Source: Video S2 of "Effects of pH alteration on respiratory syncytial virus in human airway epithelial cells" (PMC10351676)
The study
The authors grow primary human airway epithelial cells from healthy donors, submerged or at air-liquid interface, infect them with GFP-labelled RSV, and treat them with Optate, an inhaled glycine-based alkaline buffer (120 mM, target pH 9.8), or with PBS, to test what raising pH does to infection.

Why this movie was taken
It belongs to a series of ciliary motion recordings made before Optate and at 30 min and 1, 2, 3, 4, 6 and 8 h with it; this is the 30 min one. The cells are presumably differentiated human airway epithelium, but the caption does not state the donor, culture type, dose or whether virus was present. It is a single greyscale transmitted-light view with no visible fluorescent marker. It looks like a camera recording of a monitor (tilted screen edge, orange reflections), so some whole-image movement may come from the camera. No clock or scale bar is printed; frame interval and magnification are not given. About half of the frames are duplicates.

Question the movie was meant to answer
What is the state of ciliary motion 30 min into Optate exposure?

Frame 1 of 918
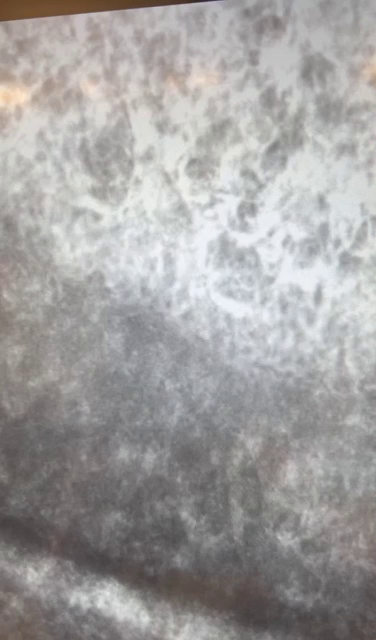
This is presumably a differentiated human airway epithelium, in which ciliated cells work alongside mucus-secreting cells above a layer of basal progenitors. Each ciliated cell normally carries a couple of hundred motile cilia, whose axonemal dyneins burn ATP to slide microtubule doublets and drive a forward stroke and a recovery stroke, typically around ten times a second. Neighbouring cilia coordinate their strokes and push mucus along over a thin watery layer. Ciliated cells are also the main target of RSV in such cultures, so an antiviral treatment needs to leave them beating. In other airway preparations, raising intracellular pH speeds the beat and acidification slows it, but strong alkalinity could also injure cells. The recording asks whether beating persists 30 minutes into Optate, a glycine buffer targeting pH 9.8.

The tissue still holds together as a dense, uneven layer, with rounded cell-sized profiles and darker clusters that may be cells, shed cells or mucus; unlabelled contrast cannot separate them. The less sharply resolved region beside them probably lies at another focal depth, perhaps because the surface is uneven. Individual cilia are not resolved, and one still cannot show beating, so ciliary activity remains undetermined until rapid, local flicker can be separated from whole-field shake.

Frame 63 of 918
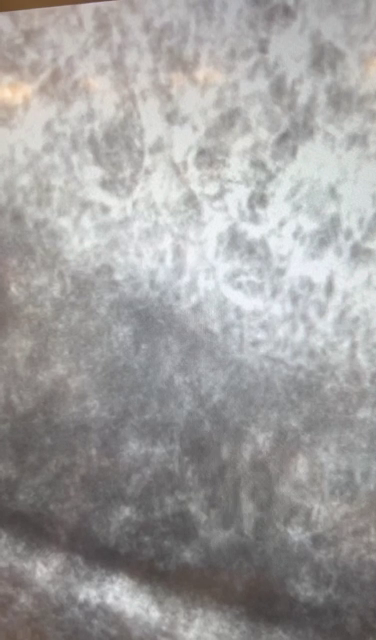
A few ciliated cells probably beat already in this short stretch, on an epithelium that stays mechanically intact. With the shake of the recording camera removed, a small patch on the outer flank of the bright crescent brightens and dims about once every ten frames, more regularly than nearly anywhere else in the layer. Farther out past the crescent, and in the pale stippled surface away from it, the fine texture flickers about 1.6 times as strongly as the typical field, without a rhythm that can be read yet. Camera movement would touch every edge and has no such rhythm, so local strokes bending the light are the likelier cause. The evidence is still thin over so few cycles.

The rounded profiles, dark clusters and pale gaps keep the same arrangement and shift together. No cell visibly rounds up, swells or detaches, so this interval gives no sign of rapid alkaline injury, though it is too brief to exclude slower damage.

The clusters also hold their places relative to the cells around them, so they are more probably attached cells, piled-up epithelium or anchored mucus than drifting debris. Cilia can beat beneath stuck mucus, or with too little coordination to carry anything.

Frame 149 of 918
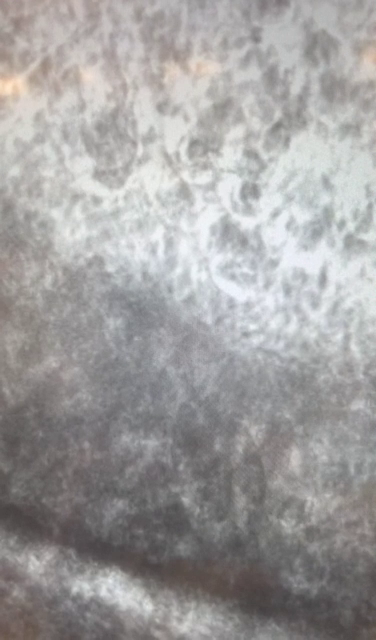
The ciliated patch on the outer flank of the crescent keeps its rhythm, which makes beating at 30 minutes more likely. The surface there again cycles about once every ten frames, now the most regular signal in the layer. The texture just beyond the crescent flickers about 1.6 times as strongly as the typical field, with only a hint of a faster rhythm. A signal that stays in one place at one pace is what anchored cilia produce, whereas camera shake or screen flicker should not pick out one small patch.

Inside the crescent-bordered profile, pale flecks fade and return while the rim stays in place. They vary no more than the surrounding tissue and have no beat of their own, so they are not where the cilia show themselves. That profile may be an unciliated or mucus-covered cell, or its cilia may lie outside the plane of focus.

The epithelium keeps its architecture: the rounded profiles, dark clusters and pale gaps hold their relative positions, no cell visibly detaches and nothing is carried across the surface. Beating in a small patch need not move bulk mucus, and slower alkaline stress would not show over this stretch.

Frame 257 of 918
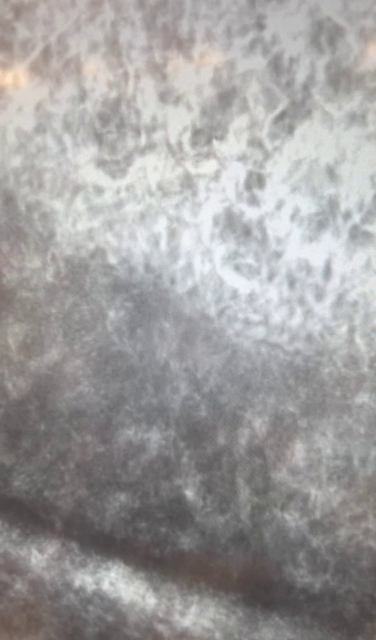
The ciliated patch beside the crescent goes on cycling about once every ten frames, and a second area, in the dimmer part of the layer, shows a quicker rhythm of about one cycle in six to seven frames. Two paces in two places suit separate groups of ciliated cells, each with its own beat, though a weak screen flicker could add to the dimmer one.

More slowly, the surface remodels next to one dark profile. A small pale, pointed edge appears partway through the interval and remains, while the pale arc beside a neighbouring dark body becomes slightly less distinct. Surrounding cells and gaps keep their arrangement, so camera drift does not easily explain this, and overall sharpness does not change. Mucus strands or a loosely attached cell edge, displaced by cilia or by fluid, could shift this way, as could a slow creep of the focal plane through an uneven layer.

This lasting change is not a beat, and the flecks inside the crescent-bordered profile still have no rhythm. No cell detaches and no mucus sheet travels, so the layer stays apparently intact while parts of it probably beat.

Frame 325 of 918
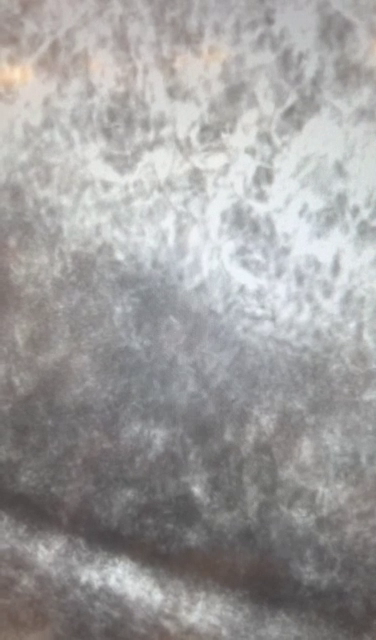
Two neighbouring groups of ciliated cells now beat at different paces. The patch on the crescent's flank still cycles about once every ten frames, and the texture farther out past the crescent has gained a readable rhythm of about one cycle in six frames. One camera or one monitor could not easily impose two rhythms a few cell widths apart, so this strengthens the case that axonemal dyneins are working 30 minutes into Optate. Frames that skip part of a stroke could make the true rates higher.

Beside one dark profile the surface keeps changing slowly: the pale pointed edge turns into a small notched border and then loses some definition. A tethered mucus strand or cell edge being gradually displaced would do this, as would a slow creep of the focal plane. The change does not repeat, so it is not itself a stroke, and no beat rhythm is found in that dark profile.

Surrounding profiles and gaps hold their arrangement, with no shedding or mucus transport evident.

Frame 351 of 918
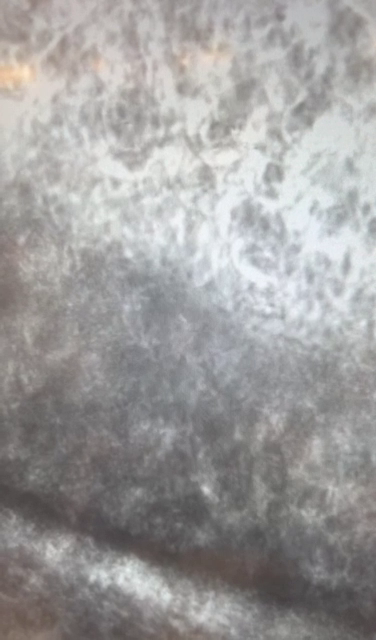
The epithelium stays anchored and shows no new event over this brief interval. Its dark clusters, crescent-bordered profile and pale gaps keep their spacing while the whole view slides together, so cells and adherent material are neither shed nor carried along.

The ciliated texture past the crescent and the pale stippled surface still flicker about 1.4 to 1.5 times as strongly as the typical field, so the cilia there probably have not stopped. The stretch covers too few cycles to read a pace, and the flank of the crescent is quiet enough here to be indistinguishable from its surroundings.

The notched border beside the dark profile is still recognisable, and the pale arc on its neighbour hardly varies. Neither moves out and back, and the flecks inside the crescent-bordered profile show no rhythm, so these remain slow features of the surface rather than signs of a stroke.

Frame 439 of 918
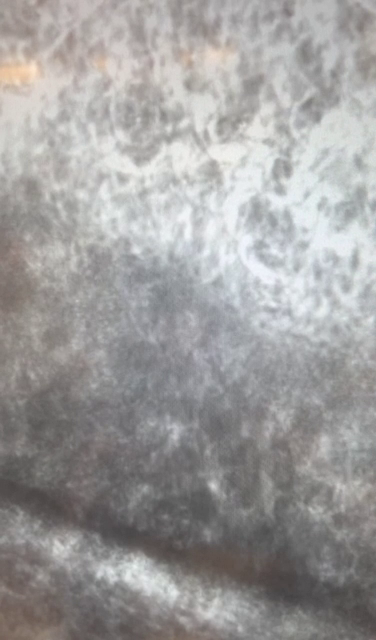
The cilia past the crescent now beat clearly. Their texture flickers about 1.8 times as strongly as the typical field and repeats about once every six frames, while the patch on the crescent's flank holds its slower pace of about one cycle in ten. Both rhythms stand out from everything else in the layer. The pace at each site is close to what it was earlier, as expected of cells with a stable supply of ATP and a steady internal state. No slowing toward arrest is evident, although the frame interval is unknown.

The dark clusters, the crescent-bordered profile and the gaps between them move together with the view, with no swelling, shedding or mucus transport evident. The notched border beside the dark profile persists, its teeth varying slightly without leaving their place. This favours a fixed cell edge or adherent mucus over loose material passing by.

Most of the layer shows no readable beat. Those cells may be secretory, covered by mucus or outside the plane of focus, so the unresponsive area cannot be counted as arrested cilia.

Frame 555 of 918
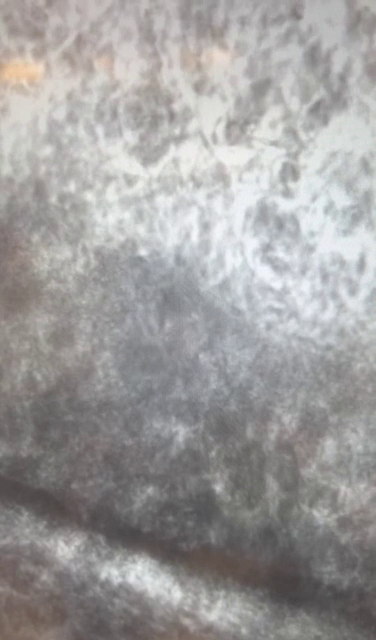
The beating area beside the crescent widens in this interval. The cilia past the crescent keep cycling about once every six frames, more strongly than before, and the surface between them and the crescent takes up the same rhythm, with its flicker now about 1.8 times that of the typical field. Neighbouring ciliated cells falling into one pace would look like this. A slow shift of the focal plane toward their tips could also reveal strokes that were already there. The crescent's flank keeps its slower beat.

The crescent itself fades slightly and gradually across the interval rather than suddenly, and the mottled body it borders keeps its place. Its rim is probably light refracted at a steep cell or mucus edge, so a slow change of slope, a thinning of mucus or a creeping focus could weaken it. Overall sharpness and brightness hold steady, which argues against a sudden change in focus or camera exposure.

A darker oval core becomes clear inside the profile, without a rhythm. The other profiles, clusters and gaps keep their arrangement, and no cell detaches.

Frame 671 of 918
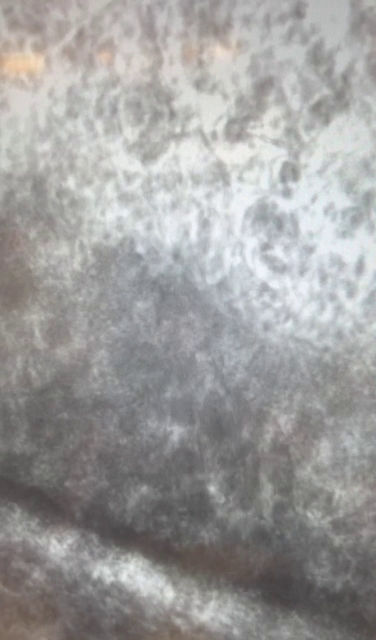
Ciliary beating is now the clearest activity in the layer. The crescent's flank pulses about once every nine to ten frames, with the most regular signal so far, and the cilia farthest past the crescent keep their quicker pace of about one cycle in six. The surface between them flickers about 2.3 times as strongly as the typical field and now follows mainly the slower rhythm. Adjoining cells with different paces can trade dominance over a shared stretch of surface, and mucus jostled by both would respond to either. Loose coordination of this kind could limit transport, and no mucus is visibly carried along.

The same stretch just outside the crescent also changes its structure more than any other part of the layer, so adherent material or the cell surface there is probably being rearranged as it beats. The crescent continues to weaken a little. Inside it, the pale flecks and dark oval core change outline without any rhythm, so the beat lies outside that profile.

The dark clusters hold their form, with no shedding evident.

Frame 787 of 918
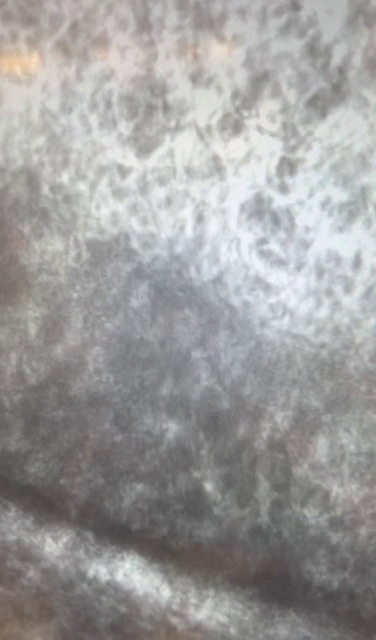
The ciliated surface just outside the crescent beats more forcefully, or lies closer to focus, with flicker now about 2.8 times the typical field. It mainly follows the slower rhythm of about one cycle in nine to ten frames, while the cilia beyond it keep to about one in six. The crescent stays weak but steady.

Away from that patch, the surface around the notched border reorganises slowly. The dark body there, ring-like and merged with the dark mass beside it early on, becomes a filled, round profile parted from that mass by a pale cleft. A cell or mucus plug turning or rounding up in place could do this, as could a slow creep of the focal plane. Its neighbour, the small dark body bearing the pale arc, changes too, from an upright oval to a more angular outline with a pale edge along its upper side. Neither change repeats, and no beat rhythm is found in the rounded body, so cilia rocking it is not supported.

The larger clusters and gaps hold their arrangement, with no cell shed or mucus carried along.

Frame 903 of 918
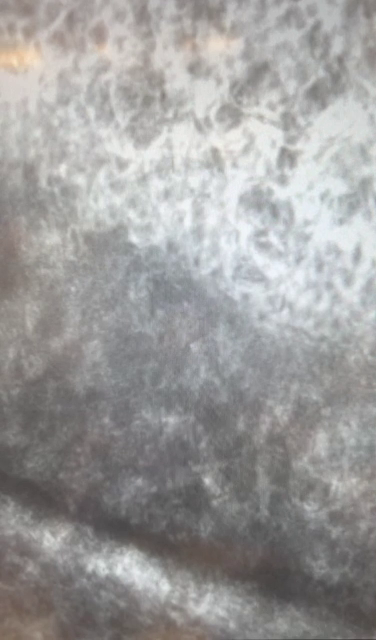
Cilia are still beating as the recording nears its end. The surface just outside the crescent flickers about three times as strongly as the typical field, cycling once every nine to ten frames together with the crescent's flank, while the cilia beyond keep their rhythm of about one cycle in six. A mottled dark profile has come into view in the slower patch. It may be a cell or mucus clump on the moving surface, brought up by local flow or by a slow change in the plane of focus.

The rounded dark body, the strand running from it toward its neighbour and the larger mottled cluster keep their places and links, so they are probably attached cells or adherent mucus. The small angular body largely keeps its form and does not swing back. Inside the crescent-bordered profile, pale flecks still rearrange without a rhythm of their own.

Thirty minutes into Optate, the tissue shows no visible gross disruption, and axonemal dyneins probably still drive local strokes. The rate in beats per second cannot be given without the frame interval.

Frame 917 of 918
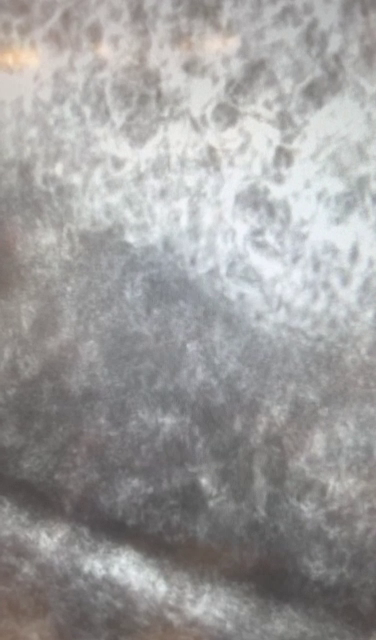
The ciliated surface just outside the crescent is still in motion at the end, and its strokes can be followed from frame to frame. The bright and dark bands there reverse and then return to nearly the same pattern about ten frames later, and the flicker is about 4.5 times that of the typical field. An out-and-back movement confined to one patch of an anchored layer is what beating cilia, or mucus they rock, would produce. The cilia farther out also keep flickering, at about 1.8 times the field, although the interval is too short to time them.

The rounded dark body, its strand and the mottled cluster stay linked and move only with the whole view. The small angular body keeps its shape and pale upper edge, and the flecks inside the crescent-bordered profile vary no more than the surrounding texture, so neither shows a beat.

At 30 minutes in Optate, the layer shows local beating with no visible shedding or bulk mucus transport. Whether it is faster, slower or less widespread than before treatment needs a known frame rate and the same field in the pre-treatment recording.

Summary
In airway epithelium, ciliated cells use axonemal dyneins to bend their cilia many times a second, and coordinated strokes carry mucus across the surface. Raising intracellular pH speeds the beat in some airway preparations (PMC11354224, PMC11312401), so Optate could plausibly affect it, but this movie measures neither pH nor a rate in beats per second. The tissue is presumably such an epithelium, recorded 30 minutes into exposure. From frame 1 to 917 its main profiles, dark clusters and gaps kept their relative positions while the view drifted and enlarged by about 7%, with no visible shedding or bulk mucus transport. With that camera motion removed, small patches pulse rhythmically. The flank of the bright crescent cycles about once every nine to ten frames, and the surface past it about once every six. Between them the flicker grew from about 1.3 times the typical field at the start to 3 times by 787–903. Slower changes ran alongside: a pale notched edge appeared by 257, the crescent faded slightly and gradually, a dark body became round and separate by 787, and a mottled profile appeared outside the crescent by 903.

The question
Ciliary motion persists, at least locally, 30 minutes into Optate. The evidence is two stable rhythms, a few cell widths apart, that camera shake does not share and that vanish when the frames are shuffled. Near the end, around 905 and 915, the same light pattern returns after about ten frames. No dye marks cilia, so mucus rocked by them may supply part of the signal. If the camera took about 30 distinct images a second, which is a guess, the rates would be near 6 and 10 Hz; human airway cells at 37 °C beat at about 8 Hz in other work (PMC11354224). Undersampling could hide faster strokes. Clear rhythm covers only about 3% of the analysed area. By a similar measure it covers about 11% in the uncaptioned companion recording, probably the pre-treatment one, but field, zoom and focus differ, so this does not show a loss caused by Optate. Coordination and change from baseline remain open.

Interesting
First, neighbouring patches beat at different paces, and the surface between them follows the quicker one around 439–555 and mainly the slower one from about 555. Confidence is high that there are two rhythms, moderate that they are separate ciliated cells. High-speed imaging at a known rate, with labelled cilia, would test this.

Second, the slower patch flickers more as the movie proceeds, while the crescent fades and a mottled profile emerges. Stronger strokes, loosened mucus or the focal plane creeping toward the cilia could each do this. Confidence is high in the increase but low in its cause. Focal stacks, labelled mucin and PBS controls would separate them.

Third, the dark clusters stay anchored, and the rounded dark body separates from its neighbour without any beat. They could be mucus plugs, piled-up cells or attached dying cells. Confidence is moderate that they stay put, low about identity. Mucin, membrane and viability stains would distinguish these, and tracer beads would show whether the beating patches move fluid past them.

